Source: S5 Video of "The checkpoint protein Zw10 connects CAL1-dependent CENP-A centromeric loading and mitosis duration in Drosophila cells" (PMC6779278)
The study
The authors use cultured Drosophila S2 cells to study how CENP-A (CID), the histone H3 variant that marks centromeres, is loaded there, and whether its amount is related to the course of mitosis. They change protein levels by overexpression or RNAi and film living cells.

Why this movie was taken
It appears to be the control for a comparison with cells given a short, low copper pulse to make extra CENP-A-GFP. The cells carry CENP-A-GFP under a copper-inducible metallothionein promoter and also express mCherry-tubulin. The caption does not say 'uninduced' outright, but attributes the visible CENP-A-GFP to promoter leakiness. Green is CENP-A-GFP (centromeres); grey appears to be mCherry-tubulin (microtubules). In the matching figure, the control's green signal was enhanced for visibility; this may also apply here. Single panel; widefield DeltaVision microscope, 40X, z-steps of 1 µm, 25 °C. One frame every 3 min; the clock runs from 0 to 39 min, an excerpt of a 16 h recording. Scale bar 5 µm.

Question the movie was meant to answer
How does a cell without induced extra CENP-A go through mitosis, and how long does it take?

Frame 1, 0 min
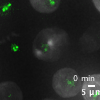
Each S2 cell marks its centromeres with nucleosomes containing CENP-A (CID), the platform on which kinetochores assemble to capture spindle microtubules. At mitotic entry the centrosomes normally recruit more γ-tubulin and nucleate dense asters, the nuclear envelope opens at the poles (PMC6003134), and microtubules attach to the kinetochores. The spindle checkpoint then delays anaphase until attachment is complete. In Drosophila cells, new CENP-A has been reported to load mainly from mitosis into G1 (PMC3093364, PMC5987708), so its supply and mitotic timing could be linked. This cell, with only leaky CENP-A-GFP expression, should supply the baseline duration.

The central cell is entering mitosis, probably in late prophase. Its microtubules are concentrated in two compact asters about 11 µm apart by the scale bar, so the centrosomes have already separated and matured. That bar makes the cell about 22 µm across, twice the roughly 11 µm of a mitotic cell in a 60X movie of the same study, so bar-based lengths are probably about twofold too large, while ratios and angles hold. The faint CENP-A foci lie between the asters, in a zone poor in tubulin that is probably the nucleus still excluding it, and no spindle fibres are visible there yet. The round neighbours have diffuse tubulin and clustered centromeres without paired asters, consistent with interphase; two bright centromere clusters lie in cells without visible tubulin and cannot be staged. CENP-A-GFP varies widely between cells, as expected from a leaky promoter in a mixed population, and its brightness may be enhanced, so it is not a measure of total CENP-A.

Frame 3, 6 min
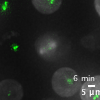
The cell has gone from prophase into prometaphase and is assembling its spindle. At 3 min its two asters still flanked a tubulin-poor zone holding the CENP-A foci. By 6 min tubulin fills that zone, rising from about a fifth to over three quarters of the aster brightness, and joins the asters into a short bipolar array, which supports the earlier reading that the nucleus was excluding tubulin. The nuclear barrier therefore probably opened between 3 and 6 min, a useful start point for timing this mitosis. In S2 cells this opening is partial: tubulin enters through gaps at the poles and accumulates inside, while much of the envelope persists into later prometaphase (PMC6003134). Microtubules from the centrosomes, probably helped by nucleation around chromatin, could then reach the kinetochores.

The poles lay about 11–12 µm apart (by the scale bar) before this and are now about 10 µm apart, perhaps because the new spindle draws them inward, although tilt or the softer focus could contribute. The CENP-A foci are scattered between the poles rather than lined up at the equator, so chromosomes have not congressed and the checkpoint is presumably still active. The fainter foci probably reflect dispersal and focus, not CENP-A loss.

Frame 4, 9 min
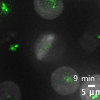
The cell is still in prometaphase, but it has now built a full bipolar spindle. Tubulin forms a continuous, broad-waisted body tapering to two poles about 18 µm apart by the scale bar, about 1.7 times the spacing at 6 min, and its axis has turned by roughly 30°. Microtubule growth and amplification, with kinesin-5 (Klp61F) pushing antiparallel microtubules apart, probably drive the lengthening. Some of the gain may be a tilted spindle settling into the focal plane, so the earlier idea that the poles had been drawn inward is now less secure.

More CENP-A foci are resolved, and most occupy the middle of the spindle, suggesting that kinetochores have engaged microtubules and congression is under way. The foci form a rounded cloud, nearly as long along the axis as across it, with a few reaching toward one pole, so there is no tight metaphase plate. They have not split into two sets, so the elongation is not anaphase. The checkpoint is presumably still active, 3–6 min after the inferred nuclear opening.

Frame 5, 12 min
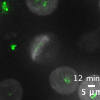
The cell remains in prometaphase, with its bipolar spindle holding nearly the same length but now visibly bent. Tubulin forms an arc between two narrow poles, bowed toward the near cortex and off-centre in the round cell. Growing microtubules confined by the cortex, or uneven pulling on astral microtubules by cortical dynein, could bend and displace it, though the movie cannot separate these. The stable pole spacing suggests that the rapid elongation or reorientation seen by 9 min has slowed.

The CENP-A foci have drawn into a narrower strand, but it runs several micrometres along the spindle rather than across its equator. Kinetochores are probably interacting with spindle fibres while many chromosomes remain unaligned, so the earlier inference of congression is only weakly supported. No separated sister sets are visible, so anaphase has not begun, and the checkpoint is presumably still delaying it 6–9 min after the inferred nuclear opening.

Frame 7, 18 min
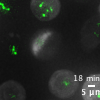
The cell is gathering its chromosomes toward the middle of a spindle whose length has stabilised, moving from prometaphase toward metaphase. At 12 min the CENP-A foci formed a strand along the spindle. By 15 min they were spread across its width, with one still near a pole, and by 18 min most lie in a central cluster with about half the spread along the axis that they had at 12 min, flanked by denser tubulin. This is better evidence for congression than before, probably driven by kinetochore fibres and chromokinesin forces on the arms, although chromosomes shifting in depth could contribute. The cluster is not yet a thin plate.

The poles stay about 16–17 µm apart by the scale bar, so outward sliding and inward forces are probably balanced. The bend has eased by roughly a third but persists, and the spindle remains off-centre with its convex side toward the near cortex, so whatever curves it is still acting or its curved fibres have not yet been remodelled. No two sister sets are moving apart, so anaphase has not begun 12–15 min after the inferred nuclear opening, and the checkpoint is presumably still waiting for the last attachments.

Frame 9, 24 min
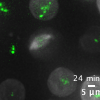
The cell is turning its spindle as a unit while its chromosomes stay in a loose version of a metaphase arrangement. Between 18 and 24 min the axis rotates steadily by about 20°, yet the poles stay roughly 15–17 µm apart by the scale bar, so rotation is not accompanied by elongation. Over the same time the spindle straightens, keeping less than half of its bow at 18 min. Cortical dynein pulling on astral microtubules is a likely cause of the turning, with one pole now close to the cortex, although passive turning of the whole cell cannot be excluded.

The CENP-A foci, still a compact central cluster at 21 min, spread by 24 min across the spindle's widened waist in a broad band that is also somewhat thicker along the axis. A dense wedge of tubulin, probably bundled kinetochore fibres, ends at the edge of this band on one side. The centromeres therefore remain near the equator without tightening into a plate, which suggests late prometaphase or early metaphase; some of the change may be the spindle rolling about its axis. No sister sets have separated, so anaphase has not begun 18–21 min after the inferred nuclear opening, and the checkpoint is probably still unsatisfied or only just being satisfied.

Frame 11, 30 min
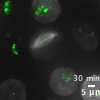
The cell is now holding a metaphase-like spindle, with rotation stopped and the two half-spindles more evenly built. The axis changes by only a few degrees after 24 min, and the dense spindle body stays about 16–17 µm long, so the forces turning it have probably balanced. Faint tubulin tails beyond the ends are probably centrosomal or astral microtubules. The dense wedge that was confined to one side at 24 min is now matched by tubulin on the other, as expected if kinetochore fibres from both poles are well developed, although the spindle levelling in depth could add to this.

The CENP-A foci remain central, with the regions near both poles clear. They still span several micrometres along the axis, perhaps reflecting sister-centromere stretch, oscillation or imperfect alignment. No two sets are moving poleward, so anaphase has not begun 24–27 min after the inferred nuclear opening. Checkpoint silencing may be close, but this movie cannot show it.

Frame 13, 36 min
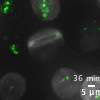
The cell has entered anaphase, and its sister centromeres have nearly reached the poles. At 33 min the CENP-A foci still formed one central group, while the spindle turned by roughly another 10° without lengthening; by 36 min two sets lie about 19 µm apart by the scale bar, one near each pole. The checkpoint must therefore have been satisfied or overridden, presumably letting APC/C trigger securin destruction so that separase could cut cohesin. Onset probably fell at or shortly after 33 min, giving roughly 27–33 min from the inferred nuclear opening.

This rapid movement within about 3 min reflects both anaphase A, as kinetochore fibres shorten, probably with kinesin-13 depolymerases, and anaphase B. The poles have moved from about 16 to about 24 µm apart, nearly half as far again, and lie close to the cortex, consistent with Klp61F sliding interpolar microtubules. The overlap of the two movements fits reports that anaphase A and B often coincide in S2 cells (PMC3080273). The bright half-spindles have given way to a few long tubulin strands spanning the gap, as expected of interpolar bundles once kinetochore fibres shorten. No lagging centromere is evident, though weak foci could be missed, and no furrow is visible yet.

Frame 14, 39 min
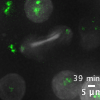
The cell has passed from anaphase into telophase and begun cytokinesis, with its centromere sets now about 34 µm apart by the scale bar, 1.8 times the roughly 19 µm at 36 min. Kinetochore-fibre shortening was nearly finished, so most of this gain probably comes from anaphase B sliding together with elongation of the whole cell, which has become about half as long again.

The separate interpolar strands have mostly merged into one dense bundle a little over 20 µm long, slimmest in its middle, where the cell body narrows between two lobes; a thin strand still runs beside one end. This fits an actomyosin ring, probably positioned by RhoA signalling through centralspindlin and Pavarotti, pinching the central spindle together. Tubulin is sparse between the bundle's ends and the centromeres, so the polar half-spindles have largely disassembled.

Each CENP-A set is compact at the far end of its lobe, with no visible laggard or bridge. Inferred nuclear opening to telophase took about 33–36 min in this one cell. Abscission and any CENP-A loading in G1 lie beyond this excerpt.

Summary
Centromeric CENP-A nucleosomes support kinetochores, which capture microtubules. The spindle checkpoint normally holds anaphase until they are attached. At 0–3 min two separated asters flanked a tubulin-poor zone holding the centromeres. Tubulin filled that zone by 6 min, so the nuclear barrier probably opened, at least at the poles, between 3 and 6 min. By 9 min the cell had a bipolar spindle about 18 µm long by the scale bar. It bent most at 12 min, was still bowed at 18 min and was straighter by 24 min. It turned about 20° between 18 and 24 min and about 10° more between 30 and 33 min, at nearly constant length. Meanwhile the CENP-A foci gathered centrally, though they never formed a thin plate. They were still one group at 33 min but two sets about 19 µm apart at 36 min, so sister centromeres had separated. At 39 min the sets lay about 34 µm apart, the interpolar microtubules had mostly merged into one bundle, and the cell had narrowed between its two lobes. Kinetochore-fibre shortening, microtubule sliding and actomyosin constriction are the likely drivers. Checkpoint activity and these motors were not imaged. Lengths follow the burned-in bar and are probably about twofold too large: it gives a 22 µm cell and a 16–17 µm spindle at 24–33 min, against about 11 µm for a cell in a 60X movie of the same study and 8.6 µm for published S2 spindles (PMC3080273). Times, angles and ratios are unaffected.

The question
The movie answers this partly. One cell with leaky CENP-A-GFP went through an orderly bipolar mitosis, with no visible laggard or bridge. Inferred nuclear opening (3–6 min) to anaphase onset (after 33, by 36 min) took about 27–33 min, and to telophase at 39 min about 33–36 min, somewhat less than the 40–50 min from nuclear opening to telophase reported for flattened S2 cells (PMC3080273). The 3, 6, 33 and 36 min frames set the timing, while 9–30 min show spindle assembly and gradual alignment. In the companion movie with induced CENP-A-GFP, the same landmarks in one cell are about 15–24 min apart, because tubulin filled the nuclear zone between 6 and 12 min and the sets had separated by 30 min. That fits a faster mitosis, but one cell each cannot give typical durations or show that CENP-A level affects timing; many cells are needed. Nuclear opening is inferred from tubulin, because no envelope marker was used, and weak foci could hide small errors.

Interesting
1. The spindle stayed to one side from 9 to 33 min, yet the cell narrowed roughly midway at 39 min. The nucleus and asters were already eccentric at 0 min, so the offset may be inherited rather than produced by cortical pulling. Spindles in the induced and control-RNAi companion movies look more central. Confidence is moderate for the offset, low for its cause. Test: track many cells in 3D with a cortical marker, with and without dynein or Mud RNAi.

2. Anaphase began from a thick centromere band. Metaphase S2 cells commonly have imperfectly aligned chromosomes, with kinetochores staggered along the spindle axis (PMC6003134), so this cell may simply be typical, although sister stretch or tilt could add to the thickness. Confidence is moderate. Test: film every few seconds with a histone marker and a Mad2 or BubR1 reporter.

3. A bright centromere cluster in a neighbour changed from a compact ring at 0 min to a curved line at 30 min, about 4.5 times longer than wide, and had partly shortened again by 39 min. Its cell shows no visible tubulin, so its stage is unknown. This could mean mobile clustering or simply nuclear rotation. Confidence is high for the change in outline, low for its meaning. Test: track foci in 3D with a lamin marker, with and without RNAi of NLP, which is needed for centromere clustering (PMC6277087).

